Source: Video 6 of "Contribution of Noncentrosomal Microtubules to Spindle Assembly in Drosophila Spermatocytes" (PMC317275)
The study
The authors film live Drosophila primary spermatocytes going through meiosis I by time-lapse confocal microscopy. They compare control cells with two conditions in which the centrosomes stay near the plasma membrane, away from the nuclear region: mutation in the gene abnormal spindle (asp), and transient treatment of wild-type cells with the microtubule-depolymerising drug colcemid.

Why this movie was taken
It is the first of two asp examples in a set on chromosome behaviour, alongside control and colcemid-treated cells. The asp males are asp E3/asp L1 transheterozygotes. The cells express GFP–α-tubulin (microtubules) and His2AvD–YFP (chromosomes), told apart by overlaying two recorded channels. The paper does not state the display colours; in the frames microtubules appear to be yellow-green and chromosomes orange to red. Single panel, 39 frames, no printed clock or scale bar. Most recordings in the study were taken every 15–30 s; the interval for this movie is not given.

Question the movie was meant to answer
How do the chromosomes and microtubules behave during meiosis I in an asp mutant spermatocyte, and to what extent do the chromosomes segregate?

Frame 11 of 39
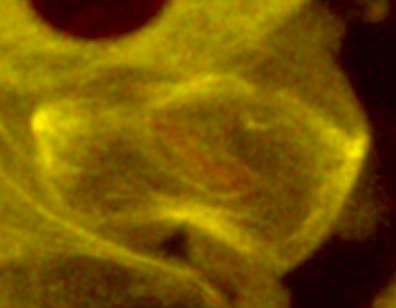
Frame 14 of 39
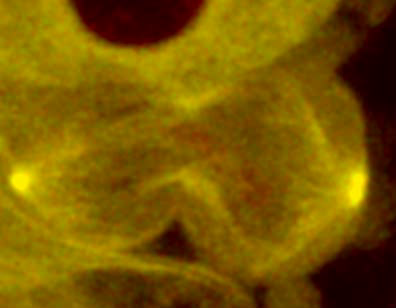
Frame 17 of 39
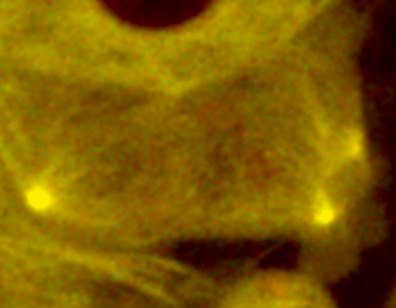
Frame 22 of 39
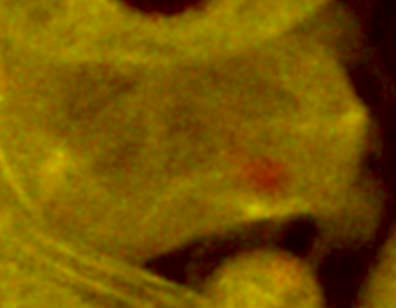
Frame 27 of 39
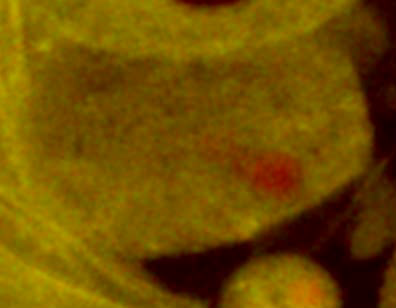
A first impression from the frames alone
Chromosome groups separate along an oblique axis, then end joined in one half. Frames show two groups drawing apart as the bundle between them lengthens (frames 8-12), keeping their spacing for a while, then appearing as a large lobe with a joined smaller lobe (frames 22-39). Neither group reaches an aster. Inference: the noncentrosomal array can drive a limited anaphase but cannot hold its poles at opposite ends of the cell, so the groups come back together. This separates moving chromosomes apart from keeping them apart, and may say what centrosome anchoring adds. Tilt could account for part of the spacing change, and identity of the groups through the dim frames 12-18 is likely but not proven.

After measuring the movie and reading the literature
Chromosomes part slightly, stay close, share one mass
In one mutant fly sperm-forming cell the chromosomes stretch into two unequal groups about a third of a spindle length apart, draw in only slightly, and end as one two-lobed mass, which is close to what the authors already reported for this very cell.

The claim that most needs a test, that the chromosome groups return to each other because their poles are not held apart, could not be tested: there are no 3D data, no labelled chromosomes and no anchoring experiment. What follows concerns one cell in 2D.

In this asp mutant spermatocyte both asters sit at the cell edge and a curved spindle lies obliquely between them. Subtracting green from red isolates the chromatin, including in the dim frames. Two blobs 27 px apart in frames 1-5 turn and lengthen from frame 7, reaching 69±7 px in frames 10-17. So an oblique separation is there. It is small: about a third of the spindle length by eye, against 0.7-0.9 in the control cell.

The ending is there too. A large lobe with a smaller one joined to it excludes tubulin at the end, like a re-formed nucleus.

The return is slight. Measured in a way that does not depend on brightness, the pair shortens from 115±10 to 100±10 px tip to tip and from 69±8 to 58±7 px between peaks, then stays there. The larger fall in centroid distance is exaggerated by growth of the main lobe. Tilt of about 30° would give the same shortening, and the mass visibly rotates late. What changes most is that the gap fills in: signal between lobes rises from 0.26 to 0.82 of the weaker lobe. A link is seen in 6 of 8 frames from 10 to 17 and in all 19 measured frames after that, but in 0 of 4 control frames. The simplest account is that the groups never got far apart and were packaged together after the furrow notch vanished.

The other movies are mixed. One colcemid cell shows a linked pair with a similar slight shortening, 86 to 76 px. The second asp cell ends with separate, unequal nuclei. So joining occurs in 1 of 2 asp cells and is not a rule. Loss of Asp itself is a confounder that the authors admit.

The source paper shows this cell in Figure 5 and says that homologues split, barely move and often enter the same daughter nucleus. Figures 2, 3 and 6 do not add distances. Figure 5 ends at about frame 14 and its arrowheads leave the upper-left group unmarked. The two groups may thus be bivalents whose homologues travel together; the movie cannot decide.

Later work reports unequal nuclei and failed cytokinesis in asp males and bridges in other mutants. What remains new is a few distances and the unshown late frames.

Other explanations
(1) Real partial return after separation (first reader). For: tip-to-tip 115 to 100 px and peaks 69 to 58 px here; 86 to 76 and 55 to 46 px in colcemid. Against: shortening is small and then stops; Video 7 does not rejoin; projection not controlled. About 30%. The stated cause, unanchored poles, is untested in any movie.
(2) The two groups are bivalents whose homologues co-segregate, not homologue sets. For: Fig 5 places its double arrowheads on the lower-right group only at 8' and 14' and leaves the upper-left group unmarked; lobes are unequal, about 0.3-0.5 late; Video 7 is unequal too. Against: no chromosome-specific label. About 50%, compatible with either of the above.
(3) A chromatin bridge recoils and draws the groups in. For: link in most frames. Against: no rapid recoil; link missing in frames 10 and 13. About 10%.
(4) Tilt, focus or rotation. For: tail swings about 110° in frames 26-39; focus changes at 6-7 and 15-16; a tilt of about 30° would give a 13% shortening. Against: length stays about 100 px during the swing. About 10% for the initial lengthening, about 35% for the late shortening. Shares overlap.

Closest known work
Nearest: PMC317275 (opened), same cell and same main result, impaired separation and shared nucleus. Left as new: only the distances, the slight late shortening and the unshown late frames. PMC10047693 (opened, passages): asp review; unequal spermatid nuclei, altered chromosome migration, disorganised central spindle, cytokinesis failure in asp males; no live joining sequence. PMC4042853 (opened, passages): after colcemid regrowth about half of spermatocytes enter anaphase with shortening k-fibres and elongating spindles; differs since those spindles elongate. PMC2562520 (opened, passages): condensin II mutants with anaphase I bridges in fly males; similar link, different cause. PMC10435969 (opened, passages): elastic tethers in crane-fly spermatocytes; a possible pull-back mechanism only. PMC5957430 and PMC8870657 seen in search results only.

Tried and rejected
Two-Gaussian fits: unstable in late frames, dropped. Centroid separation alone (69 to 47 px): exaggerates return because the main lobe grows. My first argument, that constant end-to-end length means no return, was weakened by the brightness-independent measure, which shortens 13%. My first claim of a link in every frame 7-39 was narrowed: the stricter test fails in frames 10 and 13. The middle-third mean was rejected as a link test since it is positive in 2 of 4 control frames. Repeated frames: none. Video 7 is single-channel grey, so it was read by eye. Seven searches (18-20, 24-26, 31) found no separate report of a separate-then-return sequence in asp spermatocytes; this covers titles and abstracts only.

